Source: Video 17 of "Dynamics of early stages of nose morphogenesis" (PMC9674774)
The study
The author films living chicken embryos by time-lapse microscopy, from the flat early embryo to the stage when the nose appears, and measures tissue movements to ask how mechanical forces and early tissue geometry relate to the nose.

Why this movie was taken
It is one of several movies, at different magnifications, covering the period of nasal pit formation. It shows one dissected embryo head in profile, in a single panel, with no treatment described. Imaging is white light on a Nikon Eclipse microscope at 4X, with no staining or fluorescence; grey levels show tissue relief and contrast, not a marker. Labels in the last frame mark the lens of the eye (right), the nare (nostril, lower left of the lens) and a tissue "sector" above it. Stated duration is 4 h; the frame interval is not given and no clock is printed. Scale bar 250 µm.

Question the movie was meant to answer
How do the tissues of the presumptive nose and the neighbouring eye region move and change shape during this period, and is any organised pattern visible in the tissue around the nare?

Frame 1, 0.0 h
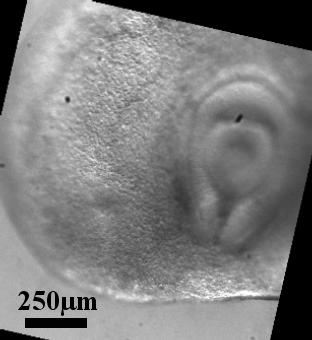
This is the side of a living chick embryo's head, where the eye and the future nose form from neighbouring tissue. The eye is already well built: the optic cup, an outgrowth of the forebrain, curves around the lens, and its rim is open on the ventral side, where two pale lips flank a cleft, the optic (choroid) fissure. In chick this fissure serves as a passage for mesenchyme, vessels and axons. In front of the eye, surface ectoderm and underlying mesenchyme cover the rounded forebrain, and their fine granular relief probably reflects cells and small surface folds.

The nose starts as the nasal placode, a thickened patch of this ectoderm. In other work, placode cells elongate and the patch bends inward while surrounding mesenchyme grows, making a pit with raised rims. Forces from the expanding brain and eye could also shape it. With no treatment or marker, the movie asks how these tissues move together and whether the area around the nare is organised.

For now the presumptive nasal region, below and in front of the lens, has no sharply rimmed pit. A faint shaded patch there may be the placode or a first shallow depression, but one frame cannot settle that.

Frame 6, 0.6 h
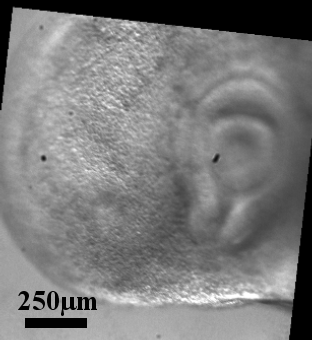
The eye's fissure lips shift subtly in these first 40 minutes, while the nasal ectoderm stays nearly flat and its grain changes area by no more than one or two per cent. The lens now stands out as a rounder body with a clearer ventral edge, but its height (about 250 µm) and its distance from the dorsal cup rim are unchanged, so this is sharper focus, not growth. The optic fissure stays open, but its front lip looks longer and more curved at its ventral end, and the rear lip is better defined. The growing cup may be bending its margin around the fissure, though slight tilt or the same refocusing could also sharpen these edges.

The head also turned by several degrees and drifted under the camera: the movie is aligned to the tissue, so the frame border rotates and fixed specks slide past. This could be flexure of the growing head or passive settling after dissection.

In the nasal region, the shaded patch with its paler centre persists, so it is probably real relief, but it has gained no distinct rim. Infolding, if under way, is slow.

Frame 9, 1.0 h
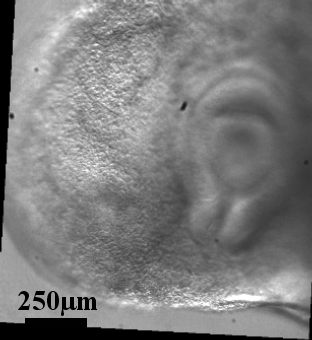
The head keeps turning in the same sense, about 3° more, with the steps growing smaller. Slowing rotation fits settling after dissection, though active flexure isn't excluded. The sudden last shift, opposite to the earlier slow drift, is probably a reframing that brings more dorsal tissue into view.

Lens and cup change little. The lens outline has softened again, so the rounder lens I described earlier was mostly focus or tilt. The optic fissure remains open, and the crests of its lips stay about 145 µm apart at mid-length, so the lips are not approaching each other yet.

The clearest difference is in the ectoderm over the forebrain, where the relief is slightly coarser and shallow creases cross its dorsal part. The sheet may be buckling slightly as the tissue beneath changes shape. The main crease, however, lies where the view was largely cut off just before the reframing, and faint marks were already there, so it may not be new. In the nasal region, the shading above the paler centre is a little stronger, consistent with a slight slope, but no pit rim has formed; the surrounding grain has hardly drawn together.

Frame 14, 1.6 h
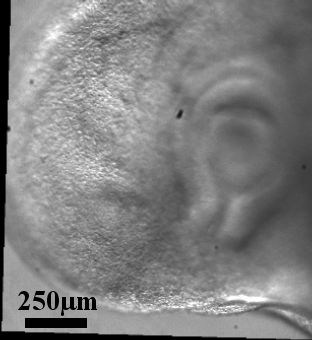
The nasal ectoderm is probably starting to tilt inward along its dorsal side. The shading above the paler centre has gathered from a diffuse patch into a short, slightly arched band, most clearly from 1.5 h. A sloping placode would give this contrast as its cells change shape and the sheet bends. Focus also moved toward the surface by the last frame, sharpening the ectodermal grain, so some of the gain is optical. The ventral side still grades smoothly into its surroundings, without a closed rim.

The same focus shift softens the cup and the front lip of the fissure, so its fading is not evidence of fusion. The lens keeps nearly the same size and place relative to the cup.

Over the forebrain, the main dorsal crease persists, but a curved crease nearer the eye fades by 1.3 h, so the buckling I suggested is at most partial and unstable. The head turns less than 2° more, consistent with continued settling.

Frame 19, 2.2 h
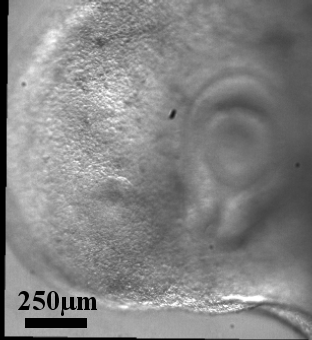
The nasal placode now seems to be bending into a shallow pit that starts on its dorsal side, while the ectoderm around it begins to draw together. A short, bright, arched edge about 100 µm long appears just dorsal to the shaded band by 1.9 h and persists through 2.2 h, while the shading beneath it gathers into a compact hollow. A crest above an inward slope would look like this, so I read it as the first dorsal rim of the nare. Apical constriction accompanies olfactory invagination in chick (PMC4736041) and could produce it, as could mesenchyme thickening beneath the rim, but neither is resolved here. Sharper surface focus may exaggerate the edge. The ventral side still slopes smoothly, so the infolding is asymmetric.

The grain of the nasal and forebrain ectoderm now converges with the eye, and its visible area shrinks by about 4% in this interval, faster than before. The shortening runs both dorsoventrally and between nose and eye. A slight tilt of the head could add to it.

The lens and cup hold their general form, and the optic fissure remains open. Its rear lip looks shorter and broader, perhaps from bending or tilt. The dorsal forebrain crease has weakened, arguing further against sustained buckling. The head turns less than 1° more.

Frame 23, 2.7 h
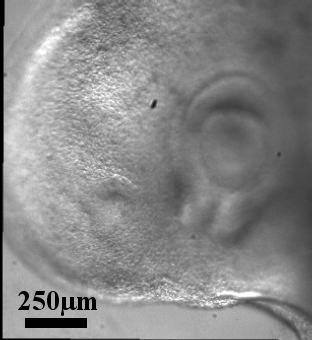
The nasal and forebrain ectoderm contracts at its fastest so far as the placode keeps bending inward. In this half hour its visible area falls by about 6 to 7%, in both axes, and the eye and nasal tissues move some 25 to 30 µm closer together. The strongest shortening is in the ectoderm between nare and eye. The first rim now runs farther toward the eye as an oblique crest, and the hollow beneath it becomes darker and more compact by 2.5 h and stays so. Faint shading also begins to wrap the front of the paler floor, so the anterior wall may be starting to tilt. The ventral side remains open.

A dark dorsal crease mark over the forebrain sits about 30 µm closer to the rim, in keeping with this contraction. Roll of the head could foreshorten one axis, but shortening in both, with tissue arriving from the nasal and the eye side, is hard to explain by roll alone. Contraction could help the pit fold in, or infolding could pull the sheet together; timing does not separate them.

Between nose and eye, a dark recess sharpens beside the front lip of the optic fissure, probably a groove separating nasal tissue from the cup. Clearer lens and lip edges suggest focus contributes. The fissure stays open, and rotation has nearly stopped.

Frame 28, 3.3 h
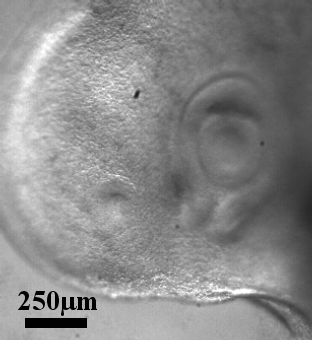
The ectoderm keeps contracting, by about 6% more in visible area, but now mostly along the axis between nose and eye, and the pit becomes better defined. The shortening is strongest over the forebrain and between nare and eye, where the dark recess deepens, and weaker around the pit itself. Its rate falls toward 3.3 h, so the fastest drawing-in accompanied the sharpening of the pit. Because one axis now dominates, some of this could be slight roll of the head.

The pit's dorsal rim curves down at the end nearer the eye, so the crest begins to hood the hollow, whose darkest part narrows to a short arc and stops darkening by about 2.9 h. The floor grows paler by contrast. The dorsal wall is probably still tilting inward, while the ventral side grades onto the floor without a lip.

A faint line separates the forebrain ectoderm from tissue dorsal to the eye by 2.8 h and persists, weaker, at 3.3 h. It could be a shallow fold bounding a territory above the nare, where relief differs between forebrain and cup, but no cell boundary is resolved.

Lens and cup edges sharpen while the lens keeps its size, suggesting a focus or tilt change rather than eye growth. The lip crests of the fissure stay about 140 µm apart. The head mainly drifts, with almost no rotation.

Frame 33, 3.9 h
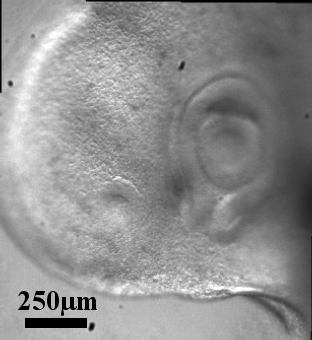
The drawing-together of the ectoderm nearly stops, with only about 1% more area lost since 3.3 h, while the nasal pit's dorsal lip comes to look like a continuous arch. At 3.3 h the crest was beaded and uneven; from about 3.5 h it is one smoother crest that bends down at both ends, and its eye-side limb reaches roughly 30 µm farther. The arch smooths just as the head is reframed and the focus sharpens over the eye and surface, so part of the change is optical. Its persistence still argues for real tissue shape, with the infolding probably spread along the placode's edge. The hollow stays tucked beneath it and grows no darker. Rim mesenchyme pushing outward or placode cells pulling inward could both hold such an arch. The ventral floor still has no lip, only a darker, grained patch beyond it, so the nare is a hooded, open-bottomed pit.

A pale strip along the front of the optic cup is clearer, keeping the nasal-side ectoderm distinct from the eye. Ventral to the cup, the surface shows fine arching striations, perhaps wrinkles from directional tension or compression, but they barely change.

The lens keeps its size and the fissure remains open; its sharper rear lip is probably focus. The head hardly rotates.

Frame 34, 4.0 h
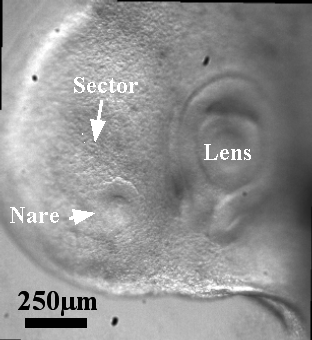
The nasal pit barely changes in these last minutes, after the contraction of the surrounding ectoderm had already levelled off. The author's label confirms the nare: a dark hollow under an arched dorsal lip, with a pale floor that still has no raised ventral rim. The lip now looks slightly more broken and its eye-side limb ends about 20 µm shorter, so the smooth continuity and much of the 30 µm extension I described at 3.9 h probably depended on focus.

The labelled sector is ectoderm dorsal to the nare, where a darker, finely grained zone lies between paler regions. A similar but less distinct dark patch lies ventral to the floor. The dorsal zone was already visible in the first hours, before the pit had a rim, so it did not form with the lip; what changed was that the sheet containing it drew together. Its tone could reflect slope, thickness or tension, but its edges grade gradually and no cell boundary or sliding line is resolved. The movie therefore shows regional organisation around the nare without showing how it arises.

The lens and optic cup keep their form and the fissure stays open. The view shifts by about 100 µm over the head, which cannot by itself deform the pit.

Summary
The nose begins as a placode, a patch of surface ectoderm that thickens and folds inward. In chick this starts around stage 17, with apical constriction that depends on BMP signalling (PMC4736041); here only surface relief and movement are visible. At 0 h the eye already has a lens, an optic cup and an open fissure, while the presumptive nose is a faint shaded patch with a paler centre. By about 1.6 h the shading gathers dorsally, probably because the ectoderm tilts inward there. A short dorsal rim appears by 1.9 h. Meanwhile the nasal and forebrain ectoderm draws together: its visible area falls by about 21% by 3.9 h, slowly at first, fastest from 2.2 to 3.3 h, then hardly at all. The hollow darkens and compacts until about 2.9 h, during this contraction. By 3.5 to 4 h an arched lip hoods it, while the ventral floor still has no raised rim. The lens keeps its size (about 250 µm) and the fissure stays open. Head rotation of about 12°, mostly in the first hour, nearly stops before the pit sharpens. Focus changes exaggerate some relief.

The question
The movie answers it largely for motion, less for pattern. The nasal ectoderm changes from a vague patch into a shallow pit, dorsal side first, while its grain and that of the neighbouring tissue converge on the region between nare and eye. The sheet around the pit loses about 17% of its visible area, and shortening between nare and eye is stronger. Fixed specks keep their spacing, so this is not a change of scale. Roll could foreshorten one axis, but both axes shorten and nose and eye move toward each other. Organisation around the nare is suggested by the arched lip and by the darker, grained sector dorsal to it, labelled at 4.0 h but already visible in the first hours. Its edges are gradual. Pit formation and contraction coincide; a single embryo without perturbation cannot show which drives which.

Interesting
First, nare and lens approach each other: the distance from lens centre to pit floor shrinks by about 75 µm, mostly between 1.6 and 3.3 h, as the ectoderm between them contracts or folds into the groove beside the cup. Confidence in the approach is moderate to high, in its mechanism low; 3D imaging with labelled surface cells would separate contraction, folding and roll.

Second, the pit forms dorsal side first and stays open ventrally. Constriction of placode cells or mesenchymal growth may be stronger dorsally. I am fairly confident of the asymmetry, not its cause. Sections stained for actin, phosphorylated myosin and dividing cells, plus local myosin inhibition, would test this and show whether the surrounding contraction is needed.

Third, the fissure lips change from long, straight ridges at 0 h to shorter, broader and more curved forms by 3.3 to 4.0 h, yet from 0.6 h their crests stay about 140 µm apart. The cup margin may be bending without closing; in chick, fusion begins only at stages 27 to 28 (PMC6606025). Confidence is low to moderate because focus varies; optical sections would separate bending from tilt.

